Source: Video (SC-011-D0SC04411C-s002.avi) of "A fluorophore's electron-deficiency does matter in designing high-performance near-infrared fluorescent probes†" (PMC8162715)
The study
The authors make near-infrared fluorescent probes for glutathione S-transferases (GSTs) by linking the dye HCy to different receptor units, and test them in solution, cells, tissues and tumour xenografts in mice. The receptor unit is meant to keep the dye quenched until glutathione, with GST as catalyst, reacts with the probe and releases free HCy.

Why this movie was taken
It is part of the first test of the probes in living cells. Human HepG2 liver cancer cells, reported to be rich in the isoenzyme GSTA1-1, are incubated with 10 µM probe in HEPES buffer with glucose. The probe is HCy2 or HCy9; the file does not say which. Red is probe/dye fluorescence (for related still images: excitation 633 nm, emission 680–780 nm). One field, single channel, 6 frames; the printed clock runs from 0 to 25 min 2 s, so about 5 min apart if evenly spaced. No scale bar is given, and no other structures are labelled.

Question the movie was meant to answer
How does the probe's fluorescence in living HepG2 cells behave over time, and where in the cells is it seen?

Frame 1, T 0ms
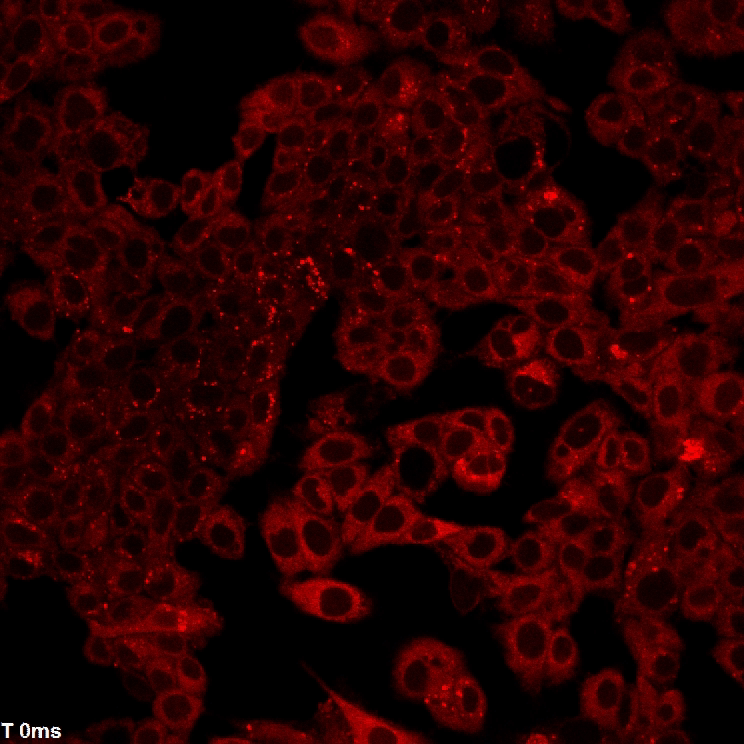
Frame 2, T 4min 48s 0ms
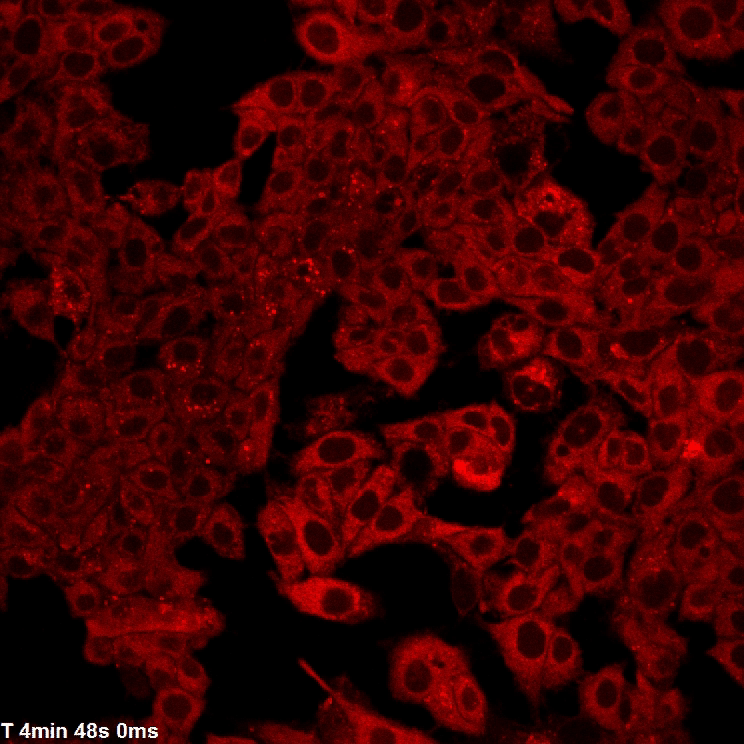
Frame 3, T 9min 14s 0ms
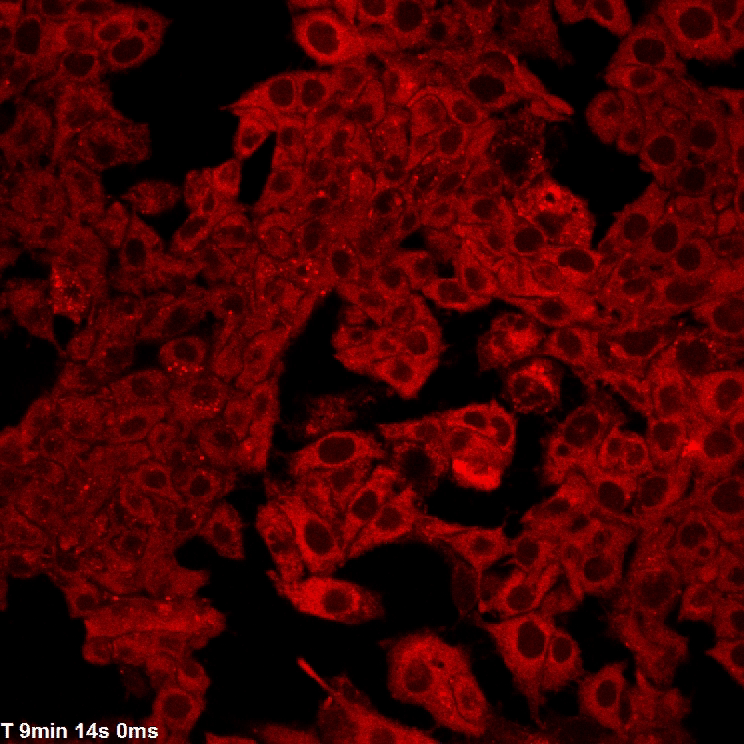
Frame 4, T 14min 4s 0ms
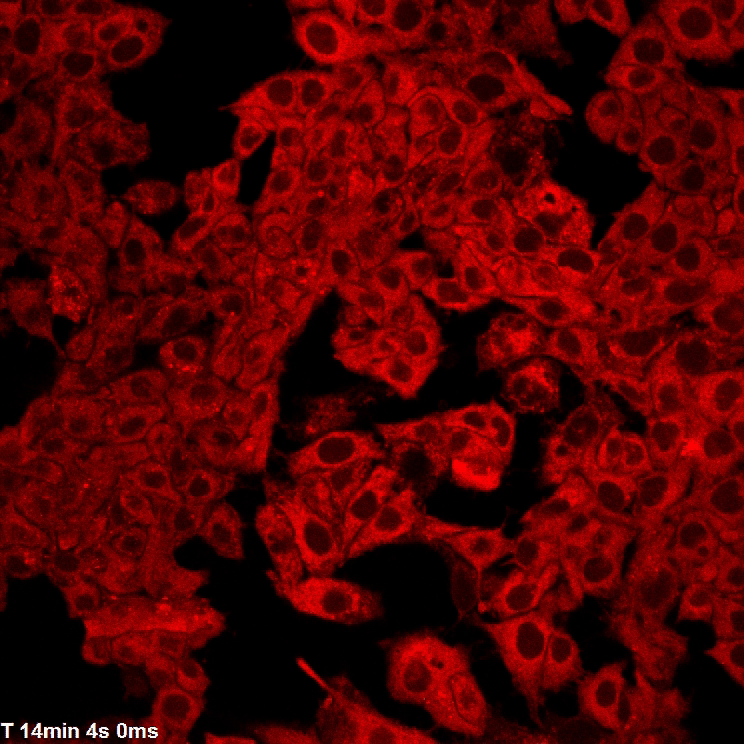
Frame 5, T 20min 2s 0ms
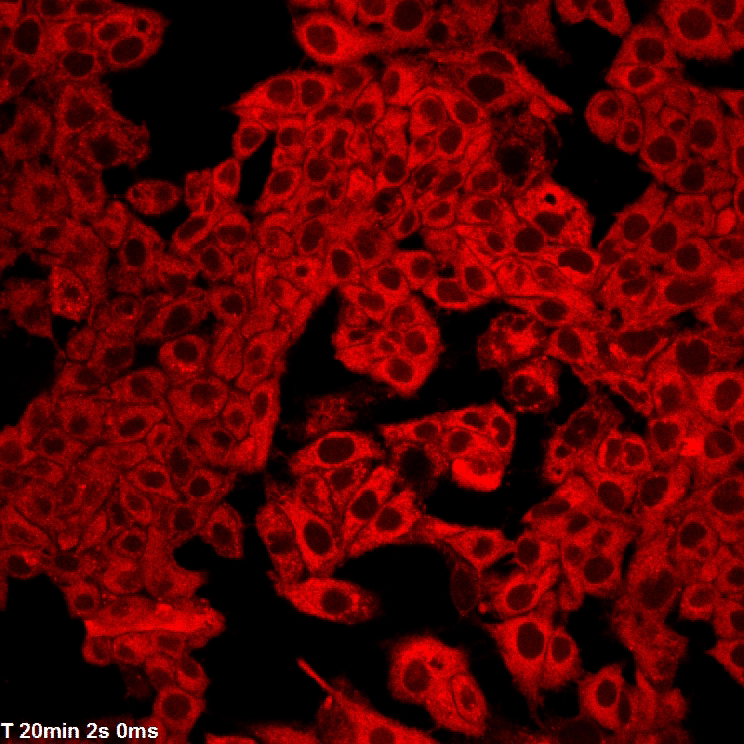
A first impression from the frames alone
A sharp dye-free hole appears where a bright cluster sat, grows, then holds its size. Frames: a compact bright cluster lies beside the nucleus at clock 0. From 4 min 48 s a sharply bounded dark hole sits at the same place within bright cytoplasm. Its area grows more than threefold by 20 min 2 s (earlier measurement), while the nucleus does not enlarge, and it is similar at 25 min 2 s. Knowledge: HepG2 cells can form bile canaliculus-like lumina, and vacuoles can swell with water. Inference: a vacuole or lumen may be swelling at a former dye-rich site, perhaps driven by export of glutathione conjugates or by stress from the probe or light. A lipid droplet entering the focal plane, or a lumen that was already there, remains possible.

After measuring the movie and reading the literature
One cell shows a dye-free hole, possibly widening
In one liver cancer cell taking up a fluorescent probe, a dye-free spot is missing from the first image, present in the next five and looks somewhat wider by 20 minutes, but the focus also shifted and other dark spots change as much, so neither its birth nor true growth is proved.

What would settle this claim is missing: no z-stack, no vehicle or no-light control, no marker and no second movie. One hole in one cell was counted.

The hole is a real image feature. From 4 min 48 s a compact dark spot sits in a bright cell at the free edge of the central island, within about a pixel of the same place for five of six frames. It darkens from 0.30 to 0.07 of its surroundings by 20 min, then returns to 0.11.

The striking parts weaken on inspection. 'More than threefold' growth comes from a threshold tied to a brightening ring; half-depth measures give 1.5- to 2.2-fold. And such change is not rare here: of 41 enclosed dark spots, many probably nuclei, nine grow at least 1.4-fold and this one ranks third. 'Where a bright cluster sat' rests on frame 1, the frame least like the others in fine detail. The nucleus of the same cell changes profile between frames 1 and 2, which suggests a different optical section. The cluster is centred 3-4 pixels above the later hole, and bright material remains at its rim. No conversion or birth is shown.

Is the later change only focus? A small neighbouring spot follows a field-wide focus proxy at r=0.98, while the main hole follows it weakly and tracks time better. The main hole is largest when focus swings back towards the plane where it was absent, and it is the darkest of the 41 at that time. These points favour true enlargement. Against them stand five points, a proxy correlated with time (-0.65), an uncorrected p of 0.042, a clipped rim and a partial reversal in the last frame. I put a static vacuole or droplet entering the section at 0.45 and modest true enlargement at 0.38.

No mechanism was tested. HepG2 can form apical lumina, but this hole lies within one cell's cytoplasm. Export of glutathione conjugates has no support, since the dye seen is released HCy. Lysosomal swelling is known for weak bases and HCy9 signal is found in lysosomes, but this compartment is dye-poor.

The paper shows the field without comment: Fig. S12 identifies the probe as HCy2 and its 30-min panel contains the hole. Figs 4, 5 and S13-S19 do not report it. The nearest opened work is a review of vacuolisation; only this single unexplained instance is new.

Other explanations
1) The same kind of vacuole truly enlarging 1.5-2.2x in section after frame 2, cause unknown (0.38). FOR: time trend, frame-5 behaviour, and the deepest darkness of 41 spots. AGAINST: n=1; ranks only 3rd of 41 in growth; smaller again (half-depth 89 to 78 px) and less dark in frame 6; rim clips at 234-244; one plane.
2) Bile-canaliculus-like lumen swelling by export of glutathione conjugates (0.07). FOR: HepG2 can make apical lumina. AGAINST: enclosed in one cell's cytoplasm with no visible cell boundary; HCy is the released dye, not a conjugate; no transporter or actin marker.
3) Acid organelle swelling caused by the probe or light (0.06). FOR: HCy9 signal in lysosomes (Pearson 0.918); weak bases swell acid organelles. AGAINST: dye-poor lumen; permanent indolium charge; no marker or vehicle control; enclosed dark spots per frame 9, 10, 10, 11, 10, 14, no clear field-wide wave, though that census mixes in nuclei.
4) Noise, drift or display artefact as the whole cause (0.04). AGAINST: five frames at one place, drift at most 0.25 px. Rising contrast and clipping do affect the size of the growth.

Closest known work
Nearest opened: PMC5342458 (passages), a review of cytoplasmic vacuolisation. Same: vacuoles that swell by osmosis, including in cells given weak bases. Differs: no HCy dye, no such single event. What is left as new is only this one unmarked instance in an HCy2-treated HepG2 cell.
PMC8637150 (passages opened): HepG2 apical lumen formation. Same: cell type. Differs: 3D Matrigel culture, lumina between cells, not minutes-scale swelling.
PMC7114728 (passages opened): related NI3 GST probe with a HepG2 video. Same: probe design and gradual brightening. Differs: homogeneous cytoplasm, no vacuole in the passages returned.
PMC4614855 (abstract only): quinacrine trapped in enlarged vacuoles. Differs: drug inside the vacuole, whereas this hole is dye-poor.
PMC8162715 (source, opened): shows the field, does not mention the hole.

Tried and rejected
Drift as cause: at most 0.25 px, rejected. The >3x growth figure: kept only as the top of a threshold-dependent range. Nuclear size as control: rejected, profile changes and segmentation erratic. First dark-blob census: too loose, caught nuclei and gaps. Stricter census: no clear wave. Earlier statement that other dark spots stay constant: withdrawn as selective; over all 41, 9 grow at least 1.4x and others shrink. Principal components: did not separate time from focus. Second-spot area as focus gauge: failed, merges with neighbours. A check gave no output and was rerun in a check. Not runnable: z-stack, vehicle, no-light, markers, replicate movie.

